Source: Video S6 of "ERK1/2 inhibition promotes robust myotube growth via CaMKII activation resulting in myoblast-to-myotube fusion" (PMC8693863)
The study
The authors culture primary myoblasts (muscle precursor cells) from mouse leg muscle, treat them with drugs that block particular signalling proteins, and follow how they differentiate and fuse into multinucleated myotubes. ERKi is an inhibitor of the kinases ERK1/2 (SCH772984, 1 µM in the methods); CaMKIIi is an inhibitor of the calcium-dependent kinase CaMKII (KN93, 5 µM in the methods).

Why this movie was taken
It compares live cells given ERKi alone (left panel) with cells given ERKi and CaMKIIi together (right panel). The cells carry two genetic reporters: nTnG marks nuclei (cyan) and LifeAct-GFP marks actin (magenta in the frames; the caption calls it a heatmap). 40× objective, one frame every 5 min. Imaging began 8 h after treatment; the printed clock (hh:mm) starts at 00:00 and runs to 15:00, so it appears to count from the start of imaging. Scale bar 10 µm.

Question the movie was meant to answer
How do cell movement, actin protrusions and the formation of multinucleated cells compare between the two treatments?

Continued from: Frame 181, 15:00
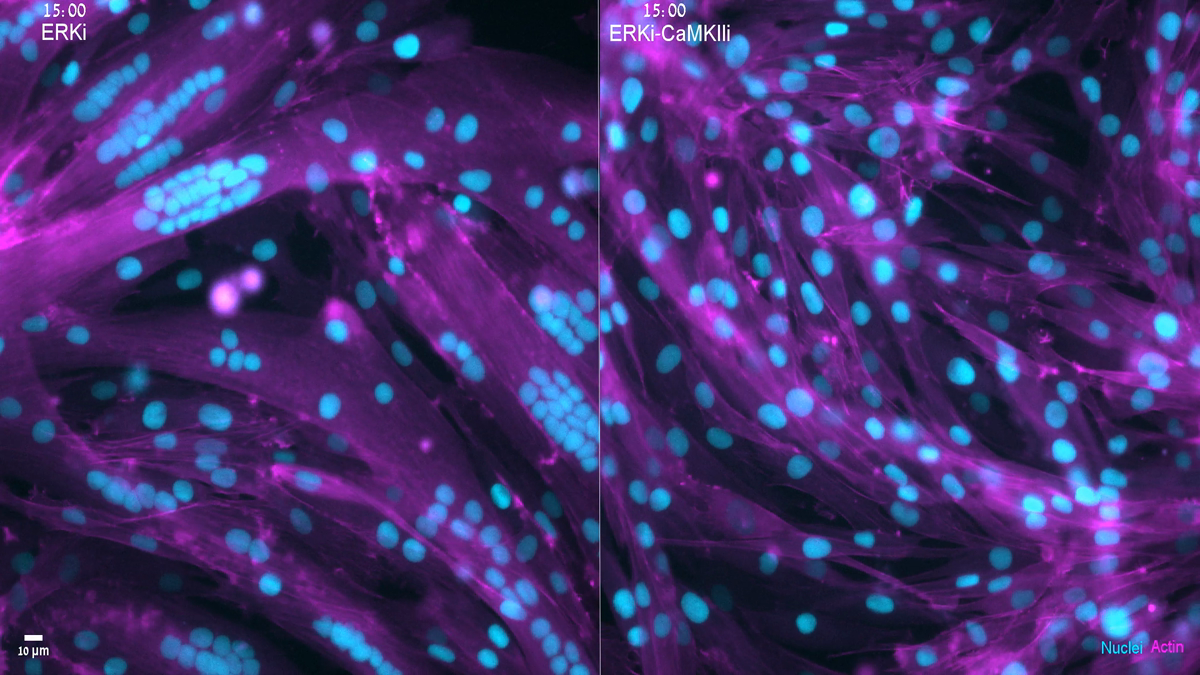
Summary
Mouse myoblasts released from ERK signalling leave proliferation, differentiate, touch and merge into myotubes; LifeAct-GFP follows the actin used for crawling, contact and pulling. At 00:00 both cultures are mostly single cells. Until about 06:00 both crawl at about 30-45 µm/h, trade neighbours and gather into reversible clusters, and some cells divide.

With ERKi alone, cells align into streams. A row of four nuclei travels as a unit from about 06:50, takes in a fifth by 07:50-08:45, and its unequal reporter levels become alike. Several ordered files of nuclei appear by 10:45-11:40. By 12:40 more than twenty nuclei pack inside one broad, smooth cell body, and by 15:00 several such blocks occupy broad myotubes. Shared cytoplasm is inferred from nuclei moving together without visible borders. The best candidate for a merger in progress is the strap: a LifeAct-rich foot holds the contact from about 12:05, disappears by 13:55, and a nucleus then passes into the broad cell by 14:25.

With CaMKII also inhibited, cells elongate and bear spiky protrusions, but their contacts mostly come undone. At 15:00 they remain narrow, with no clear myotube.

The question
Multinucleation differs clearly. Nuclei packed with at least three others within 15 µm stay at about 1-4% in both cultures until 10:00; with ERKi alone they then rise to 10% by 11:00-12:00 and 17% by 14:00-15:00, while with both inhibitors they stay at 1-3%. Small groups (11:40-15:00) leave limited fusion possible there.

Movement falls in both. Nuclear speed starts near 40 µm/h in each; with ERKi alone it holds until about 08:00 and settles near 23, partly nuclei moving inside myotubes. With both inhibitors it falls earlier and lower, to about 27 by 09:00 and 14 by 15:00. When packing takes off (11:00) speeds are similar, so immobility is unlikely to explain the failure by itself, although reduced earlier motility could contribute.

Actin protrusions persist with both inhibitors (02:55, 07:50, 15:00), and LifeAct rises by about a quarter to a third over the movie in both; I did not count protrusions. In related ERK-inhibited cultures, slowing and rising LifeAct accompany differentiation, and adding a p38 inhibitor leaves differentiated, unfused cells (PMC10912675). The doubly inhibited cells resemble that state, but without a differentiation marker the movie cannot separate a fusion block from incomplete differentiation, nor can it prove that KN93 acts through CaMKII. It shows one field per treatment, and the ERKi-alone field started slightly denser (about 200 against 180 detected nuclei).

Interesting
1. With ERKi alone, myotube nuclei gather into dense blocks that glide together (12:40-15:00). Motors may be clustering them on microtubules; in muscle cells, microtubules nucleated at the nuclear envelope are needed for nuclear positioning (PMC5640514). The gathering is clear, the mechanism a guess. Kinesin or dynein inhibition, or low-dose nocodazole added after fusion, would test it.

2. Multinucleation accelerates late: small rows first, then large blocks within a few hours (from about 10:45). Early myotubes may recruit cells, as the strap suggests, after holding an actin-rich contact for nearly two hours. I am moderately sure of the timing, less of the cause, since some blocks moved in from outside the field. Mixing cells with differently coloured cytoplasm and adding the CaMKII inhibitor only after small myotubes form would show whether CaMKII serves this later growth, and whether doubly inhibited cells ever build such a focus.

3. Some cells divide many hours into ERK inhibition. Clear divisions run to about 03:30 with ERKi alone and to about 07:10 with both inhibitors (roughly 11.5 and 15 h after treatment). They may have committed to the cycle earlier, or inhibition is incomplete. I am fairly sure of division, but one late cell cannot show that CaMKII inhibition delays cell-cycle exit. A cell-cycle reporter alongside an ERK activity reporter would distinguish these.

